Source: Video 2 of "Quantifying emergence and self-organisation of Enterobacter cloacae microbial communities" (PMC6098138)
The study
The authors inoculate bacteria in soft agar, take time-lapse images of the whole dish, and develop a mathematical (multifractal) way to measure how the spatial arrangement of the population changes over time. The strain is an isolate whose 16S rRNA is closest to Enterobacter cloacae.

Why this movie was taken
It is one of four replicate experiments under the same conditions (labelled Experiment 2). About 10^6 cells in 10 µL were placed at the centre of a 94 mm Petri dish holding a layer of 0.26% agar motility gel about 1.3 mm thick (M9 salts, glucose, succinate, four amino acids). The dish was sealed with parafilm and kept at 25 °C. There is no fluorescent marker: an LED panel lights the plate from above and a camera images it from below, so dense cells block light and look darker, and sparser regions look brighter. Single panel showing the whole dish; no scale bar. The printed clock runs from 0.00 to 91.17 h; the paper states one image every 10 min.

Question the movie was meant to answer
How does the distribution of bacteria across the plate change over time after inoculation at the centre?

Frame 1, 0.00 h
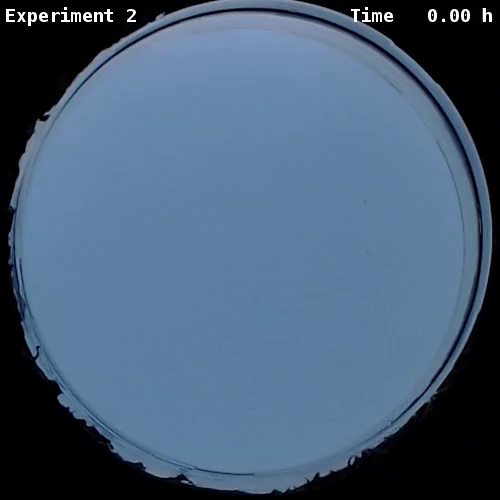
The system is a founding population of about a million *Enterobacter cloacae*-like cells at the centre of a thin, very soft gel. Members of this species are typically motile rods with peritrichous flagella. In other enteric bacteria, 0.26% agar leaves water-filled pores wide enough for cells to swim through, with tumbles helping them back out of dead ends. The glucose, succinate and amino acids feed growth, and some of them, probably the amino acids above all, can also act as attractants sensed by chemoreceptors. As cells consume them they carve their own gradients, so growth and chemotaxis together can drive a travelling band outward. Cells may also deplete oxygen in the sealed dish, or release signals that draw neighbours into clusters. The experiment asks how these local behaviours turn a point inoculum into a population-wide spatial pattern.

At 0.00 h the bacteria have not yet built any visible structure. The gel transmits light smoothly, with no dark spot even at the inoculation site, so the founders are too few to block detectable light in so thin a layer; the gentle shading across the dish is uneven illumination, not cell density. Nutrients are presumably still uniform, and the cells must multiply many times before their distribution can be read.

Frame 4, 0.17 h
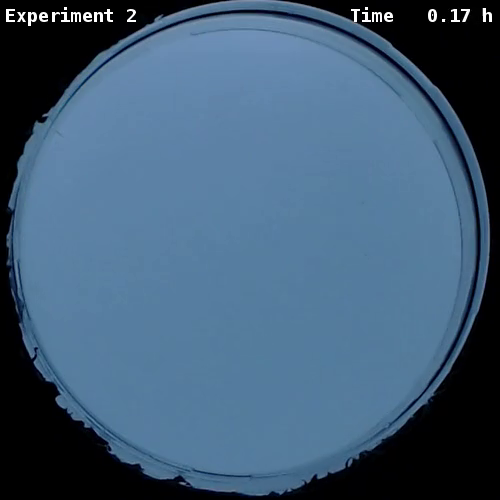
The population has not visibly changed in these ten minutes: the bacteria still cast no shadow at the inoculation site, and the gel passes light as smoothly as before. That is what the cells' own timescale predicts. Ten minutes is probably less than one division even for well-fed enteric bacteria, and slower still in minimal medium at 25 °C, so the founders can scarcely have increased in number. They are probably adjusting their enzymes and transporters to the gel's nutrients, and some may already be swimming into its pores, but neither would show at this density. The slight overall dimming and the sharper line near the rim affect dish and gel together, so they reflect a small shift in lighting or dish position rather than growth. The frame therefore serves as a second cell-free baseline for judging later darkening.

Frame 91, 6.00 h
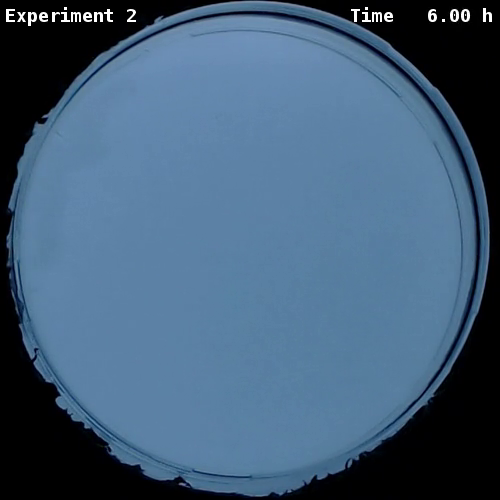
The bacteria are still in a hidden phase after six hours: neither a dark spot at the inoculation site nor a ring around it has appeared, so any growth or spreading remains below what this optical path can show. Silence does not mean inactivity. If the founders came out of lag and doubled every couple of hours, a plausible rate in minimal medium at 25 °C, they would number only around ten million. Spread through even a centimetre or so of gel by swimming, that many cells would absorb or scatter well under a few percent of the light across 1.3 mm. Motility may therefore delay visibility by diluting the population as it multiplies, but a long lag would look the same.

The faint, duller patches that appear near one side of the dish after about 4 h lie far from the founders and have no link to the centre, so condensation on the lid is likelier than bacteria.

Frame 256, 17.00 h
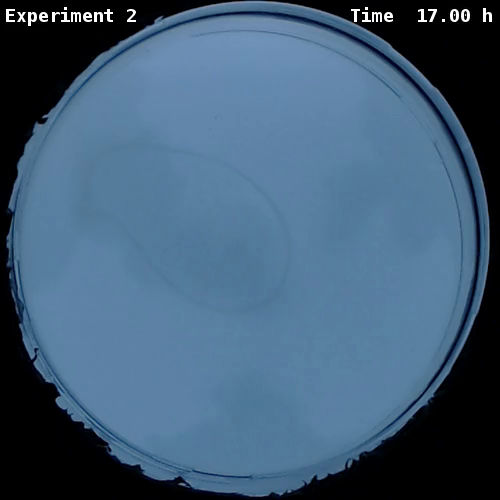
The bacteria have organised into a travelling front, becoming visible as a thin, dark oval by about 15 h and enclosing a far larger area by 17 h. That timing fits related *E. cloacae* isolates on the same type of gel, whose bands coalesce after 12-18 h (PMC6448878). A narrow rim denser than the gel on both sides suggests a chemotactic band: cells at the edge consume an attractant, probably an amino acid, and swim up the gradient they create, while growth replenishes their numbers. Followers would remain behind at lower density.

The front is not circular. On one side it advances about 5.5 mm between 15 and 17 h. Toward the opposite wall the oval loses its end by about 16 h, while a separate stretch of front sharpens about 30 mm from the inoculation site, and by 17 h the two have joined into a lobe. No band is seen crossing the gap, so cells had probably reached that region earlier, too sparse to see, although a dull patch there could hide a faint band. The replicate dishes bulge in the same image direction despite differently arranged patches. A shared cause, perhaps a slight tilt letting inoculum liquid run, therefore seems likelier than local gel differences.

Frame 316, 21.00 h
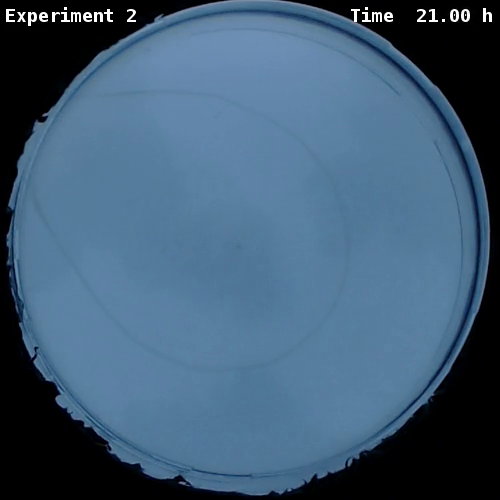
The population is now expanding as a travelling band, advancing about 11-12 mm in four hours on the side away from the lobe. It gains pace slightly, from roughly 2.6 to 3 mm/h, within the 2-5 mm/h reported for other *E. cloacae* isolates, whose bands also start slowly (PMC6448878). This is far below swimming speed, as expected for tumbling cells held to the pace of a self-made gradient. The band stays narrow, consistent with attractant consumption continually re-forming that gradient.

The lobe's tip advances at about 2.5 mm/h, no faster than the rest, and its indented flank straightens by about 18-19 h, as happens when each stretch of front moves outward at a similar speed. The opposite front enters another dull patch without bulging or speeding up abruptly, so the patches themselves do not ease swimming. Both observations support an early, transient displacement of cells on the lobe side, perhaps by a liquid film.

By about 20-21 h the lobe's leading band has reached the wall and faded, leaving the ring open there, probably because no fresh attractant lies ahead. A tiny dark spot becomes clear near the inoculation site by about 20 h, possibly residual growth.

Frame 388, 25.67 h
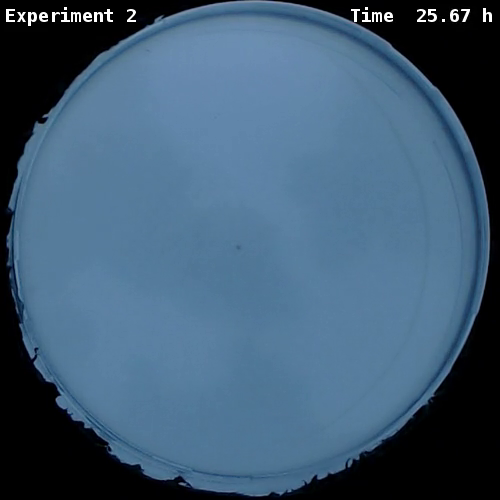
The migrating band is finishing its sweep of the dish. On the side away from the lobe it advances about 15 mm in 4.7 h, having sped up a little further from about 3.0 to 3.3 mm/h. The absence of slowing fits cells re-creating their own attractant gradient as they go; simple random spreading would slow with distance. Elsewhere the band fades where it meets the wall, first around the lobe and then along its flanks, leaving one open arc by 25.67 h. Because the lobe gave one side a head start, the population reaches different walls hours apart.

The outermost arc keeps nearly the same contrast as at 21 h even though its radius has grown, so growth and recruitment probably keep pace with the stretching. Only the ends near the wall fade. The swept gel shows no clear pattern beyond the central spot, so any cells left behind are diffuse or too sparse to read.

The spot at the inoculation site darkens without spreading, supporting local growth or accumulation of cells that did not migrate, probably attached or clumped; a precipitate remains possible.

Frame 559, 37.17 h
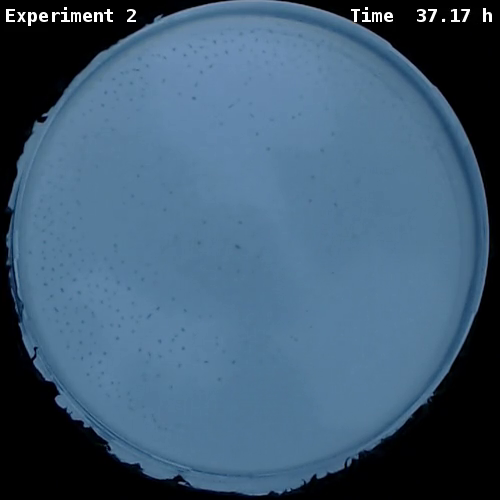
The population has switched from travelling to clustering: cells left behind by the band are apparently gathering into many small dense aggregates. The first appear near the centre, which the band swept first, by about 26-27 h, as the last arc meets the opposite wall. Clusters then reach the lobe-side wall by 30-31 h, multiply there by 33-35 h and begin on the opposite side by 37 h, when roughly 250 are visible. This order broadly follows the band's path, suggesting a local delay after its passage. The centre stays sparse, so timing alone does not set cluster density.

The roughly 2 mm spacing in crowded regions hints at self-attraction, with each cluster drawing in its neighbours. One faint streak on the lobe side splits by about 34-36 h into two dashes that shorten and darken, as contraction would produce. *E. coli* can aggregate by secreting aspartate, notably when growing on succinate, so a similar signal is plausible here. Another *E. cloacae* isolate, however, clusters on glucose minimal gel (PMC8759663), so succinate may not be essential. Microcolonies growing from trapped cells, or precipitates, could also make dots.

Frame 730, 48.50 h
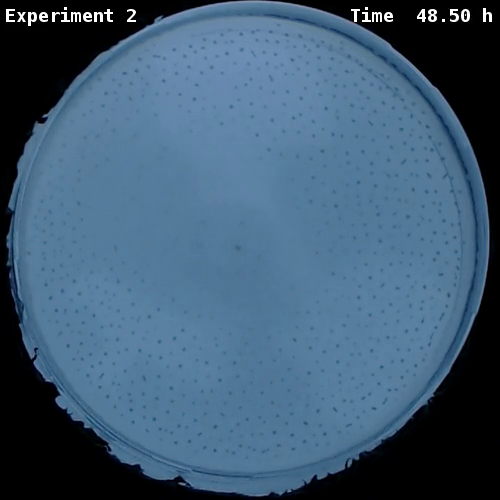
The population has now extended its clustering around the dish, so the cells form a broad annulus of regularly spaced aggregates around a nearly empty centre. On the side that was mostly blank at 37 h, spots appear progressively outward and approach the wall by about 41 h. The last gap fills by about 43-44 h, with a little over 600 aggregates, after which the spots mainly darken. This outward order again resembles the band's path, supporting a local delay after it passes.

As clusters darken, the gel between them becomes slightly lighter while the average over cluster and gap changes little. That favours cells being gathered from their surroundings over microcolonies simply growing in place. Nearest neighbours sit roughly 1.5-2.5 mm apart, and most aggregates shift by only a few tenths of a millimetre. Some elongated spots become rounder without joining, favouring contraction. Another *E. cloacae* isolate behaves differently: about a third of its aggregates merge, although its cells likewise become packed into a non-swimming core surrounded by swimmers (PMC8759663).

Several early spots near the centre and on the lobe side fade or vanish by 48.5 h, which makes stable precipitates less likely. Their cells probably disperse as an attractant signal, or the nutrients or oxygen sustaining it, runs down.

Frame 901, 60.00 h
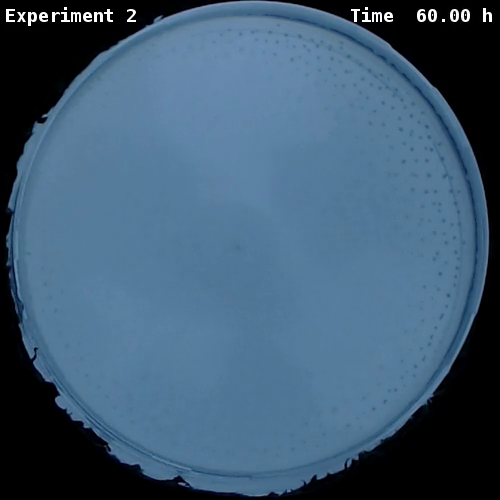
The population is now disbanding its aggregates in an ordered wave, so the spot pattern was transient. Clearing spreads outward from the centre and the lobe side. Each cluster fades roughly 33 h after the band passed its position, and most of those that could be timed fall within about 32-35 h. Across the opposite side this carries the clearing outward at about 2.5 mm/h, close to the band's own pace. By 60 h most survivors form a crescent along that wall. Clusters therefore dissolve in the order the band visited them, even more regularly than they formed, as if each patch of gel runs down a similar store after being swept.

Most aggregates fade where they stand, without visibly merging or moving toward the wall. As they fade, the gel between them darkens again and the regional average does not brighten, so the light-blocking material stays and spreads out. That supports cells dispersing, probably as local signal or nutrients run out, and argues against widespread lysis. A dish-wide oxygen shortage alone explains this order less well.

The central spot behaves differently: it weakens after 48 h but keeps about a third of its peak contrast, so some attached cells, debris or precipitate probably remain there.

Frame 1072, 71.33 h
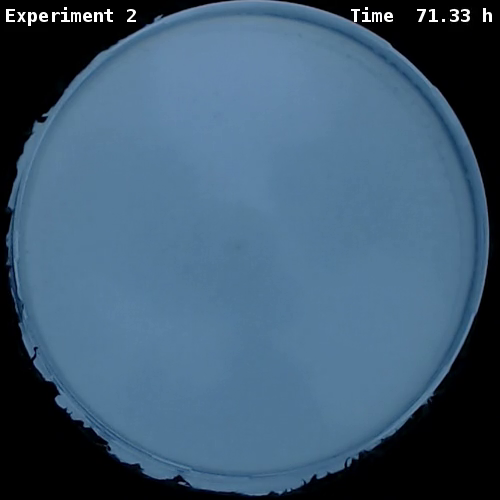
The population completes its dispersal, and no clear aggregate pattern remains. The last crescent along the wall weakens from its inner side by about 61.7 h, is mostly faint by 63.7 h and survives only as a few traces near the wall by 65.7 h. From about 67.5 h the gel looks almost uniform apart from the small central spot.

This ending looks like the final stretch of the same outward wave rather than a separate collapse. The crescent's inner edge keeps moving toward the wall at about 1-2 mm/h between 60 and 62 h, and because only a few millimetres of clustered gel remain, the last clusters are gone within hours. Those nearest the wall still last longest. That fits cells on the late-reached side exhausting a local signal or nutrient after the same delay as elsewhere, with no need for a sudden dish-wide shortage.

Most clusters again fade in place. The formerly crowded gel ends slightly darker, not lighter, so the cells have probably spread into it rather than lysed. Transmitted light still cannot tell swimming cells from intact dead ones.

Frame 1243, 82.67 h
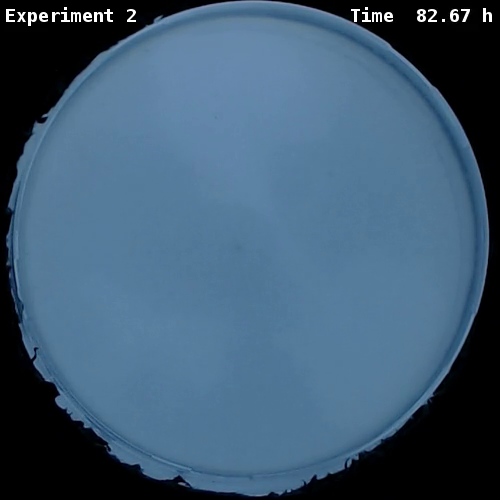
The population has settled into a featureless state, with no new band or second round of clustering in more than 11 h. A few very faint traces along the wall on the late-reached side are still discernible at 71.33 h but are hard to find after about 75 h. They extend the earlier tendency for clusters nearest the wall to last longest. The central spot persists with almost unchanged contrast, about a third of its peak. It did not disperse with the other clusters, so it probably contains attached cells, debris or a precipitate where the inoculum went in.

The lasting quiet suggests that the cells no longer generate gradients strong enough to gather them, probably because the carbon sources or oxygen have run low and growth has largely stopped. Cells that still swim could even out the former gaps of about 2 mm within hours, judging by the spreading rates of other enteric bacteria in soft agar, and random motion would then keep them mixed. The gel does not brighten, so large-scale lysis seems unlikely, but non-motile or intact dead cells would look the same. The uniform dish therefore does not reveal whether the population is still active.

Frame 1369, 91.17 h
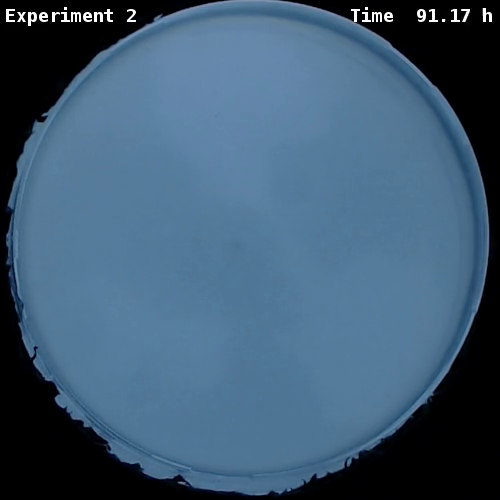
The population does not visibly change in these last 8.5 h: no band or cluster forms, and only the small residual spot at the inoculation site remains. The gel has now stayed almost uniform since about 67.5 h. That is longer than the roughly 15 h the much smaller founding population needed to produce its first visible band, so resources are probably too depleted for growth and gradient-making to restart, although loss of motility or cell death could also keep the dish quiet.

The bacteria's distribution has thus gone from an invisible point source, through an expanding band and an annulus of aggregates, back to apparent uniformity. The order visible in between was probably sustained by consumption and signalling, and ended when these ran down. Apart from the residual spot and the lasting dull patches, the final dish resembles the first. Its cells have probably spread throughout and changed its chemistry, but so thinly that their shadow is hard to separate from the background.

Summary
A population of motile *Enterobacter cloacae*-like bacteria grows and swims through the pores of soft agar, probably arranging itself by sensing gradients it creates. The founders are undetectable at 0.00 h. By about 15 h their descendants form a narrow oval band, joined by 17 h to a lobe toward one wall. The band then crosses the remaining gel at 2.6 mm/h rising to about 3.3 mm/h, within the range of related isolates (PMC6448878) and consistent with cells consuming an attractant and following the resulting gradient. It reaches the lobe-side wall by about 20-21 h and the opposite wall by about 27 h. Cells left behind gather into dense aggregates, first near the centre by 26-27 h and then across the lobe side from 30-31 h. By 43-44 h they form a broad annulus of about 600 aggregates, typically about 2 mm apart, probably through a secreted attractant. The clusters then fade in place roughly 33 h after the band passed, leaving a crescent at 60 h. From about 67.5 h the gel looks almost uniform, probably because resources or signals have run down, and it stays so until 91.17 h except for a residual spot at the inoculation site.

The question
The bacterial distribution changes from an undetectable central inoculum (0.00 h) to an asymmetric travelling band (17.00 h), then to aggregates that are densest first on the lobe side (37.17 h), surround a sparse centre (48.50 h), and retreat to a crescent on the late-reached side (60.00 h). It ends almost without visible structure (91.17 h). The movie answers the question clearly for dense structures, but only partly for the whole population. Transmitted light shows thinly spread cells poorly, so it hides most of the first 15 h and cannot tell whether the final cells are swimming, immobile or dead but intact. It also cannot identify the chemical cues.

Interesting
First, band passage seems to start a local clock. Where both times could be measured, clusters fade about 32-35 h after the band on all sides, whereas they darken after a looser delay of about 13-20 h. I am fairly confident of the timing, less of its cause; running down a local nutrient or signal store would fit. Inoculating off-centre and measuring local nutrients would test this. The sparse centre needs another explanation.

Second, clusters appear to exchange cells with the gel around them. The gaps lighten slightly as clusters form and darken again as they fade, while the regional average does not brighten; in the three replicates it does not brighten during fading either. Dispersal therefore seems likelier than lysis, with moderate confidence. Fluorescent cells with a death stain, plus local succinate or oxygen additions, could confirm this.

Third, an early lobe shapes the timing of everything later. All four dishes bulge in the same image direction although their dull patches differ, so chance is unlikely. A slight tilt that let inoculum liquid run, or another shared gradient such as temperature, is plausible; confidence is low to moderate. Rotating or levelling the dishes, and tracking beads with labelled cells, would help.

